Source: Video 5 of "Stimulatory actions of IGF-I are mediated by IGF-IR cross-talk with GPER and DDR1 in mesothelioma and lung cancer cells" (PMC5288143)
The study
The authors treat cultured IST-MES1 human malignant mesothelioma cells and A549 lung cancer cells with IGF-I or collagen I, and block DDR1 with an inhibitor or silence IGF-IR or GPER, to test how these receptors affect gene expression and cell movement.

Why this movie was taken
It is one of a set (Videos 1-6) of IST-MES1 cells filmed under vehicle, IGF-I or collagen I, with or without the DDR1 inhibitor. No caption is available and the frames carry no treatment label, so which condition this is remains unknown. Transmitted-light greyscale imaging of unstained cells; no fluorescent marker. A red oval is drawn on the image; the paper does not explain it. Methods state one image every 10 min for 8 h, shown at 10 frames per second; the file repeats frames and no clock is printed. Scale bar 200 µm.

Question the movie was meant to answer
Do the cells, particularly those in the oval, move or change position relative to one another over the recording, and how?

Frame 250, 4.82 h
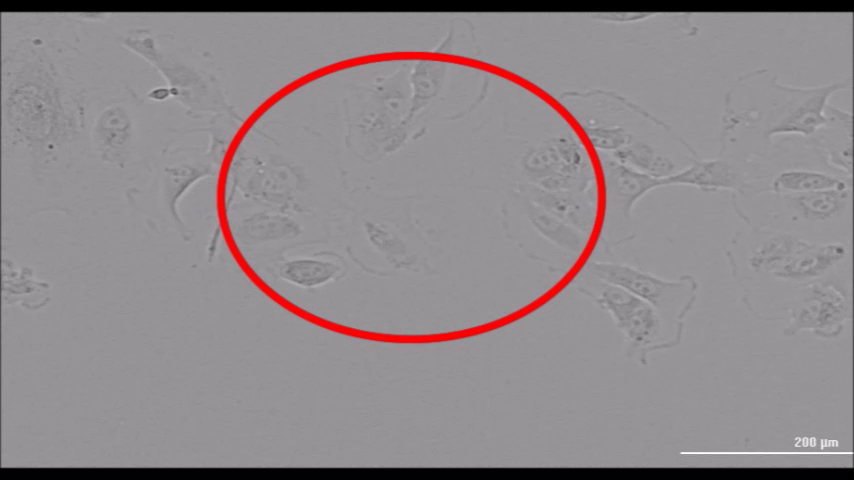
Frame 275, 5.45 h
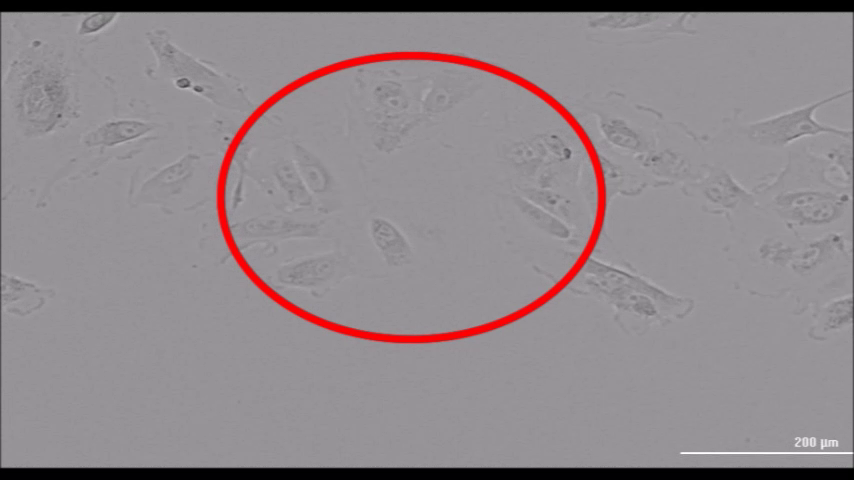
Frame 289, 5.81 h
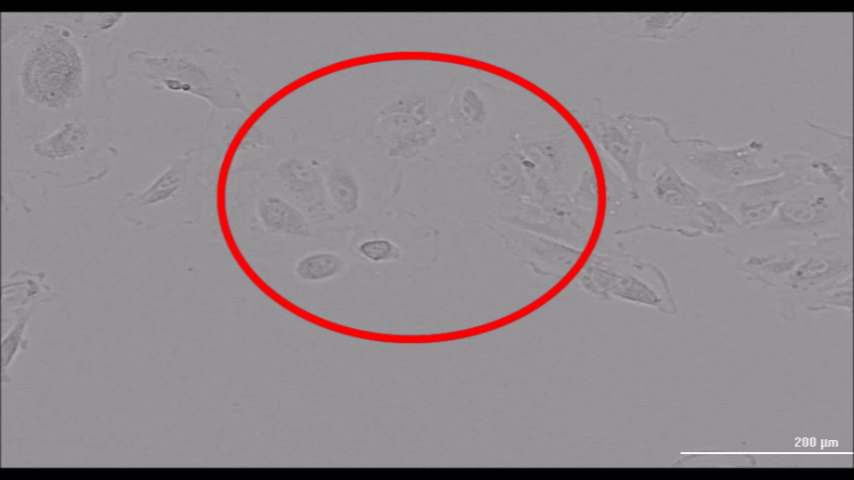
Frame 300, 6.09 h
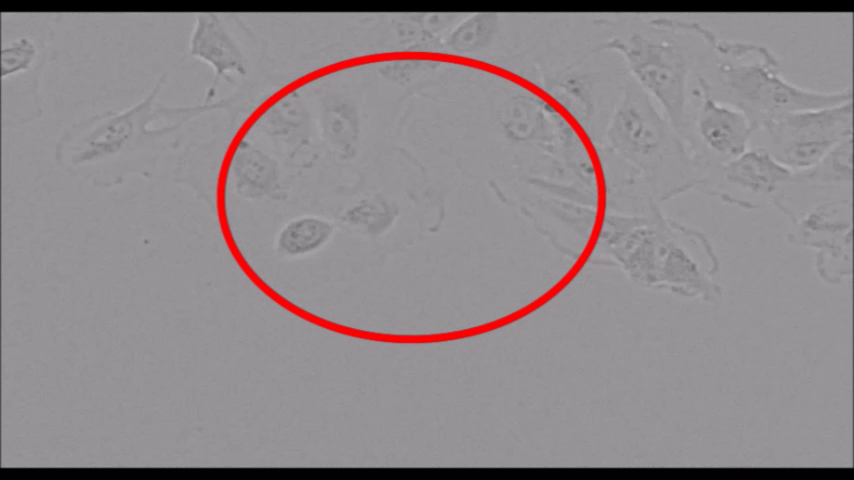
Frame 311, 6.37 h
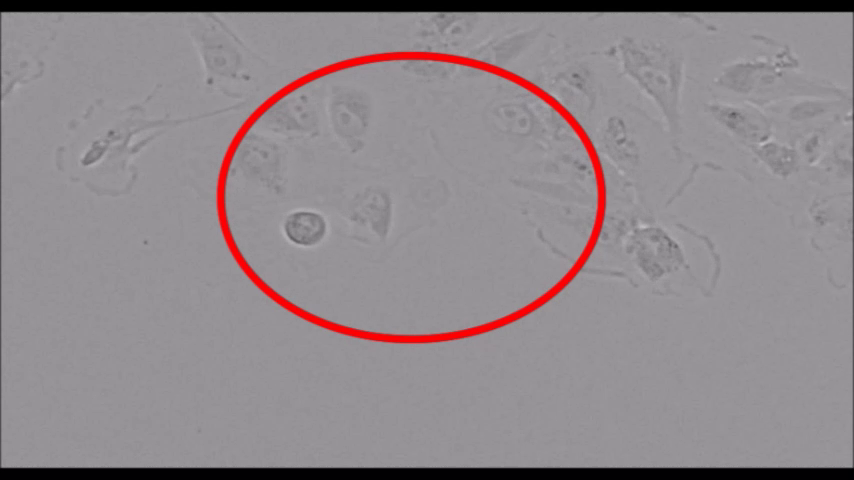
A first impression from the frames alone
The gap cell compacts repeatedly at roughly similar spacing, out of step with its neighbour. Seen: the gap cell is compact and bright-rimmed at about 5.81, 6.65 and 7.54 h and flat and granular between (6.09, 6.85-7.36, then flattening by 7.92 h). An earlier, longer compaction spans about 4.8-5.5 h. The last three peaks are about 0.84 and 0.89 nominal hours apart. The former lone cell is roundest at 6.37 h, when the gap cell is flat, so a field-wide focus change cannot explain all of it. Inference: a relaxation oscillator of cortical contractility and adhesion is possible, but three or four events cannot establish periodicity and absolute times may be wrong. The notes report the reversals but not their spacing.

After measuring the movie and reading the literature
Repeated cell compaction seen; no rhythm shown
In an IGF-I-treated culture, one mesothelioma cell briefly turns compact and dark three times, mostly out of step with its neighbour, but three events in an edited film cannot show a regular rhythm.

The proposed rhythm did not pass its test. With 3 events in 1 cell, the two intervals (9 and 10 images) agree as well as random events do in 19-29% of draws, and autocorrelation does not beat a simple noise model (p = 0.12 or 0.60). Power is low, so a rhythm is unproven and not disproved. The tests of mechanism (contractility reporter, ROCK inhibition, unedited stack) cannot be run here.

What is seen: the title card reads IGF-I, and the repeated frames hold 88 unique images, whereas Methods imply about 49; hours are nominal. In 3 of 3 named events (frames 289-293, 322, 357-361) the gap cell looks small, dark and bright-rimmed, with flat granular phases between. Local contrast roughly doubles each time; 2 of 3 pass a strict darkness threshold and the event at 322 just misses. Thresholded area did not fall at events 2 and 3, so shrinkage rests on the eye. The claimed compaction at 4.8-5.5 h lacks the dark rim.

Out of step: correlation with the neighbour is 0.11 and with the field 0.24. The neighbour is roundest at 311 while the gap cell is flat, but both are raised at 289-293 and 322; only 357-361 is clean. At 322 several cells sharpen together, so focus may contribute.

Two further points weaken the spacing. A dark excursion at 339-343, possibly a knob on the cell, would make the intervals 9, 5.5 and 4.5. And at frame 300 the film is enlarged about 1.2-fold and reframed, with a content change of 2-3 ordinary steps, so one or two images may be missing in the first interval. The final image is out of order: it belongs beside frame 332, not after 372.

Elsewhere, the neighbour has two broad compact episodes and one COL1 cell compacts irregularly by eye, though its trace gave only two broad peaks. Vehicle and inhibitor movies change less overall (0.88-0.97 against 0.52-0.56), but their cells were not traced and scale differs, so no treatment effect is claimed.

The simplest reading, inferred at about 75%, is irregular retraction and re-spreading of a motile cell. Pulsed Rho-driven retraction is known, as are random lamellipodial cycles and rounding after lost adhesion. The source passages and Figure 9 report motility only. What remains is one cell of a known kind, and a warning about zoom and frame order.

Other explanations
(1) Mechanical pushing by neighbours or partial detachment as sole cause: about 10%; cannot be separated without adhesion imaging. (2) Self-timed contractility oscillator: about 4%. For: spacing of 9 and 10 images. Against: p 0.12 and 0.60, chance agreement 19-29%, extra excursion, edit inside the first interval. (3) Focus or display change making the events: about 5%. Against: neighbour and field do not covary with the gap cell, and 357-361 is dark while the neighbour is flat. For: several cells sharpen at 322, and zoom changes apparent size at 300. (4) Aborted mitotic rounding: about 3%. Against: dark episodes last 1-2 images, outline mostly angular, no division seen. (5) Identity swap: about 3%; position next to the same neighbour is continuous in consecutive crops, but centroids were placed by hand and the step at frame 300 is a weak link.

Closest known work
All read as passages only. Nearest: PMC11378911 (opened): excitable, pulsatile Rho activity drives retractions in endothelial cells, with myosin 2 as slow negative feedback. Same: repeated retraction events. Differs: sensors, edge-level, minutes, endothelial. PMC5436877 (opened): melanoma cells with random, persistent or oscillatory lamellipodia; random extension and retraction resembles this, but on patterned fibronectin and for lamellipodia, not whole cells. PMC10165398 (opened): interphase rounding by actomyosin and ERM after induced partial loss of adhesion. PMC7710677 (opened): local GEF-H1/Rho/myosin contraction pulses, minutes. PMC2581916 (opened): periodic contractions with 18 s period, too fast. What is left as new: only that the behaviour is seen in one IST-MES1 cell under IGF-I; my one search on mesothelioma shape change found no such report.

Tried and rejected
Texture-threshold area: came out against shrinkage at 2 of 3 events, and judged unreliable because it follows contrast and lamella. First whole-frame registration returned nothing. A second, filtered before zooming, put the jump at frame 300 at 6-8 image lags; the corrected version with a synthetic-zoom control put it at 2-3. COL1 contrast trace did not confirm the irregular repeats seen by eye beyond 2 broad peaks. Autocorrelation not significant, low power, and the trace spans two magnifications. Image counts in other movies used a fixed threshold and are approximate.

